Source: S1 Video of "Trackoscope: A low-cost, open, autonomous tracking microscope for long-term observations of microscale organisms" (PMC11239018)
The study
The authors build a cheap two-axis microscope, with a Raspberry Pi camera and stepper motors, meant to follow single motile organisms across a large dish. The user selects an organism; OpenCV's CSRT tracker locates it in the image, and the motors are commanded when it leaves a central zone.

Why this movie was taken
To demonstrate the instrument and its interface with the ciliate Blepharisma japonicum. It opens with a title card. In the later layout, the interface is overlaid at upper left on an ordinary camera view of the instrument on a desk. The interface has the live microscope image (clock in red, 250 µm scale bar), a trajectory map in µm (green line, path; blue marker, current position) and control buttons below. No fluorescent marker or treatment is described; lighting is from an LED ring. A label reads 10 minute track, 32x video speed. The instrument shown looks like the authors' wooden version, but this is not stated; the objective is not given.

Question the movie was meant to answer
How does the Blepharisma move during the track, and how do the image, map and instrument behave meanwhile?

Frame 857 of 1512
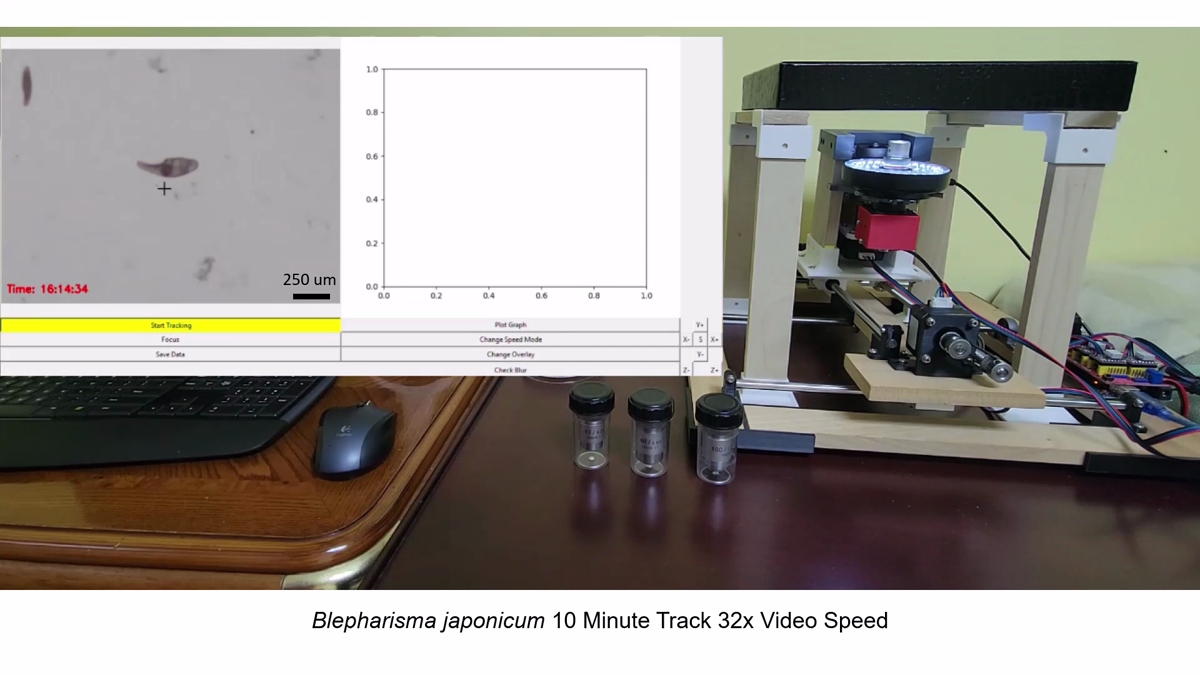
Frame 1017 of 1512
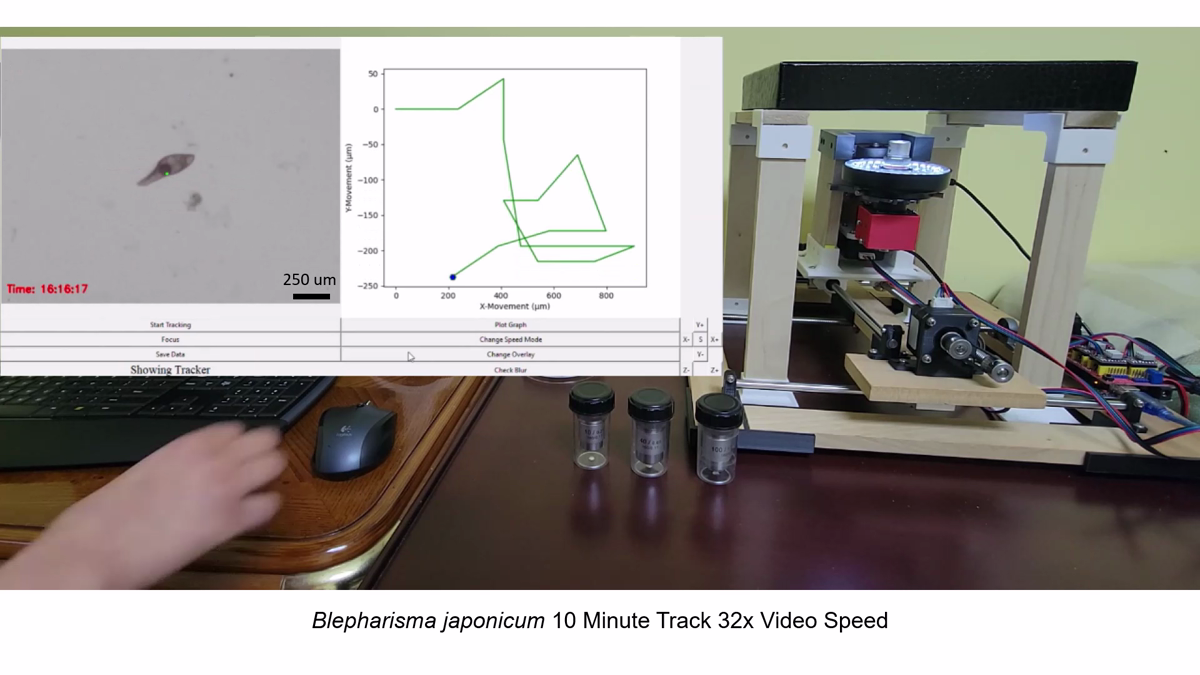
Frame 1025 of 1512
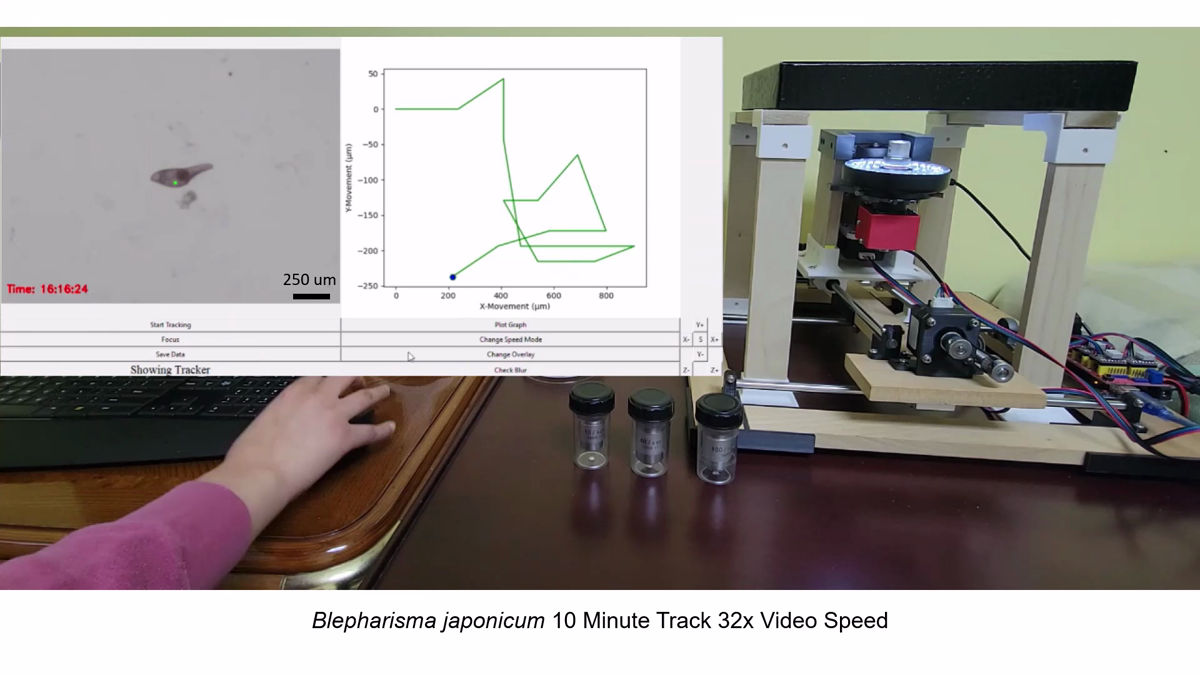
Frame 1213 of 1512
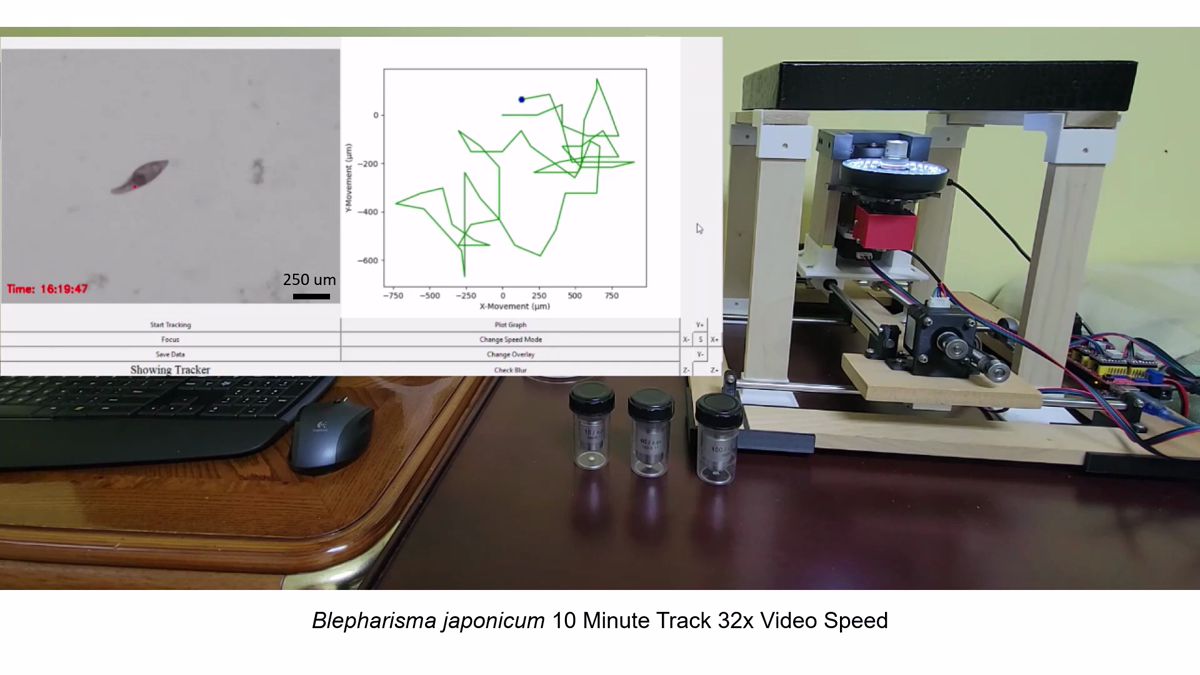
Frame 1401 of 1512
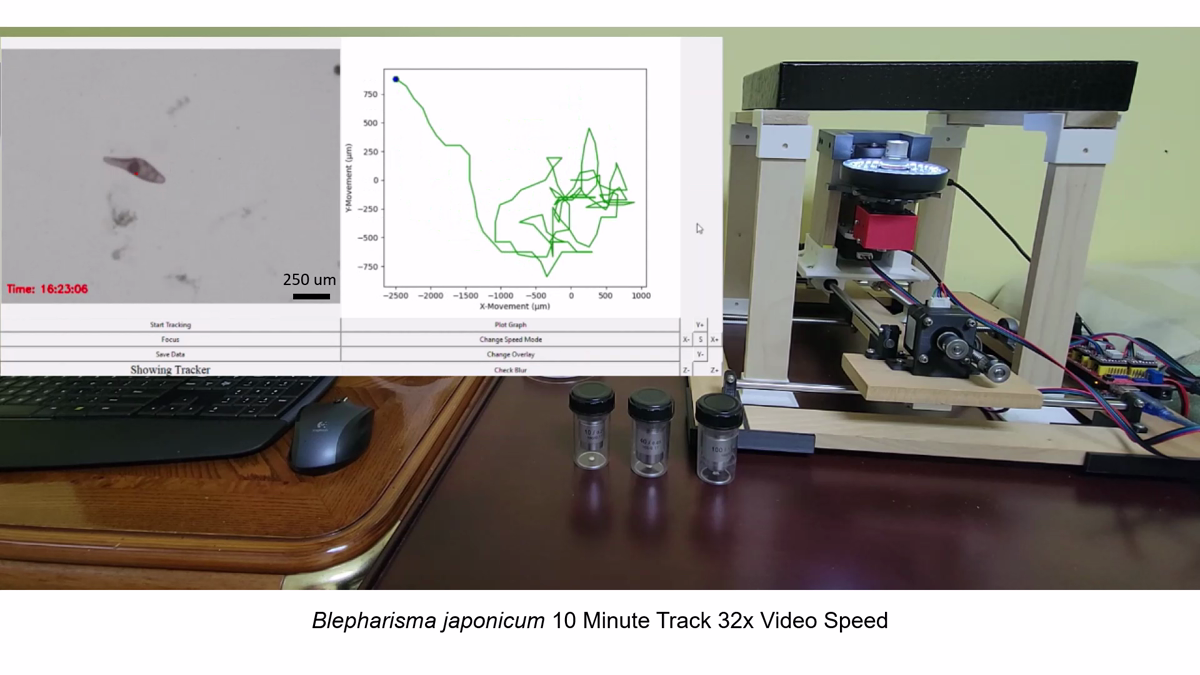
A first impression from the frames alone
Local looping, then a directed run, then looping again at a distant site. Seen: the map stays a tangle for over seven minutes (to about 16:22:00), then draws one gently bending course. It tangles again about 4.5 mm from the start by 16:24:56. Backing is not detectable during the run (16:22:06 to about 16:23:45) and returns with the looping. Established: in ciliates, the frequency of ciliary reversal sets turning. Inference: one cell may switch between search and relocation modes mainly by changing reversal rate, since speed barely changes at departure. Lighting shows no obvious change at either switch. Views are seconds apart, and this is one cell with one full switch each way.

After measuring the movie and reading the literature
One cell backs often, then runs without backing
In one tracked Blepharisma, backward swimming was seen in 32 of 117 three-second intervals, then in 0 of 27 during one run of about 95 seconds at unchanged forward speed, then in 6 of 22 after another cell and a clump of debris came into view.

This is one cell and one run. Reversals could not be scored at full video rate, no other Blepharisma could be compared, and I did not test whether backing inside the loops also follows encounters. The key zero rests on one correction by eye.

Blepharisma swims with its narrow end leading. Like other ciliates it can reverse its cilia, back up, swing to a new heading and go on (established knowledge). The first reader saw one cell loop in one place, leave on a long bending course and loop again, and proposed that it changed its reversal rate rather than its speed.

I tested this without trusting the instrument's map, by finding the cell and its leading end in each kept frame and measuring its movement against debris. The debris-based track shows the same sequence, so it is not a plotting artefact. The first tangle is looser than described, and the map's distances are doubtful: along the run, movement by the scale bar was 1.7 to 3.2 times larger.

Net backing occurred in 32 of 117 three-second intervals before the run, 0 of 27 during it and 6 of 22 after it; sharp turns went 20, 0 and 3. The automatic count in the run was 1 of 28; by eye that interval is forward swimming and was misregistered. I checked only 3 of the 38 loop backings by eye, and all 3 were real. The cell backed about 400 um at 16:22:02-06 and then left. Forward speed was 149 um/s in the last minute before leaving, 146 in the run and 104 on arrival.

The 'two modes' reading is weaker. The run was chosen because it looked straight; shuffling the intervals gives p = 0.018 for so long a gap, after the exclusion and without allowing for dependence between intervals.

The end of the run also has a context the first reader did not mention. A second Blepharisma enters view at 16:23:43 and backing resumes by 16:23:48; then a debris clump appears and the cell turns round near it, backing by 16:24:14. This suggests a response to surroundings but does not prove it: no contact was seen, and an earlier passing cell provoked no backing. Departure has no visible cue.

The paper draws comparable tangles and runs in Fig 3, but the passages I read do not analyse them. Changing the rate of avoiding reactions is a known ciliate mechanism, and pooled Paramecium turns fit a single constant rate. Searches found no such Blepharisma study.

Verdict: a measurable bout without detected net backing at constant forward speed, most likely ordinary kinesis ended by an encounter. Internal mode switching is possible but not shown. Many cells tracked at video rate, with encounters scored, would decide it.

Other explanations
1. A single constant-rate random process with one long gap, about 23%. For: the run was picked afterwards; shuffle p is only 0.018, after an eye exclusion; intervals are not independent; pooled Paramecium inter-turn intervals are exponential. Against: the gap is the longest by far (96 frames; next 42).
2. Internally timed search and relocation modes (first reader), about 12%. For: departure has no visible cue and speed is unchanged. Against: one cell, one run, and an arrival that coincides with another cell and a clump.
3. Tracker or map artefact, under 5%. Against: the debris-referenced track reproduces the shape and backing is visible by eye in the 3 intervals checked. For: the map is coarse, laggy and disagrees in scale; some loop backings may be registration errors.
4. Slow recovery from handling or light, small alone. For: forward speed rises from 69 to about 150 um/s over the session. Against: backing stays roughly level until 16:22, and speed and backing both shift again on arrival.

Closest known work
Nearest opened, PMC11146437: Paramecium caudatum inter-turn intervals are exponential, i.e. a constant-rate process, from 250 recordings of 2-3 min. Same: turning rate as the controlling variable. Differs: argues against two modes, other species, short recordings. Left as new: one quantified backing-free bout at constant forward speed in one Blepharisma.
PMC8208649 (opened): review stating that kinesis in Paramecium can act through the avoiding reaction (klinokinesis) or swimming speed (orthokinesis). Same principle; no Blepharisma and no two-mode claim in the passages read.
PMC9663998 (opened): mode switching in Stentor coeruleus between swimming and adhering. Same: mode switching in a heterotrich over ~25 min. Differs: shape and attachment, not reversal rate.
PMC10206458 (abstract only): Paramecium obstacle contacts and avoiding reactions; bears on the encounter explanation.
PMC12901667 (abstract opening only): Tetrahymena movement in fragmented microcosms.
Nine searches found no quantified reversal-rate modes in free-swimming Blepharisma. The tool covers only open PMC titles and abstracts, so older motility work could be missed.

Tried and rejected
First segmentations picked up a neighbouring cell (1441) and the clock or scale bar; fixed in a check. Unconstrained debris registration gave false jumps and 3 'backings' in a slightly wider run window (from 1342), including the true one at 1345; replaced by a speed-limited search with closure checks, which still left one false backing at 1384. Map steps against debris shifts gave weak correlations (-0.46, 0.36), so the map was not used for kinematics. Forward speed, loop 1 versus run: Mann-Whitney p = 0.13. Debris density and brightness showed no matching step at departure. Only every third frame is available, so backing shorter than about 2-3 s may be missed in all phases.

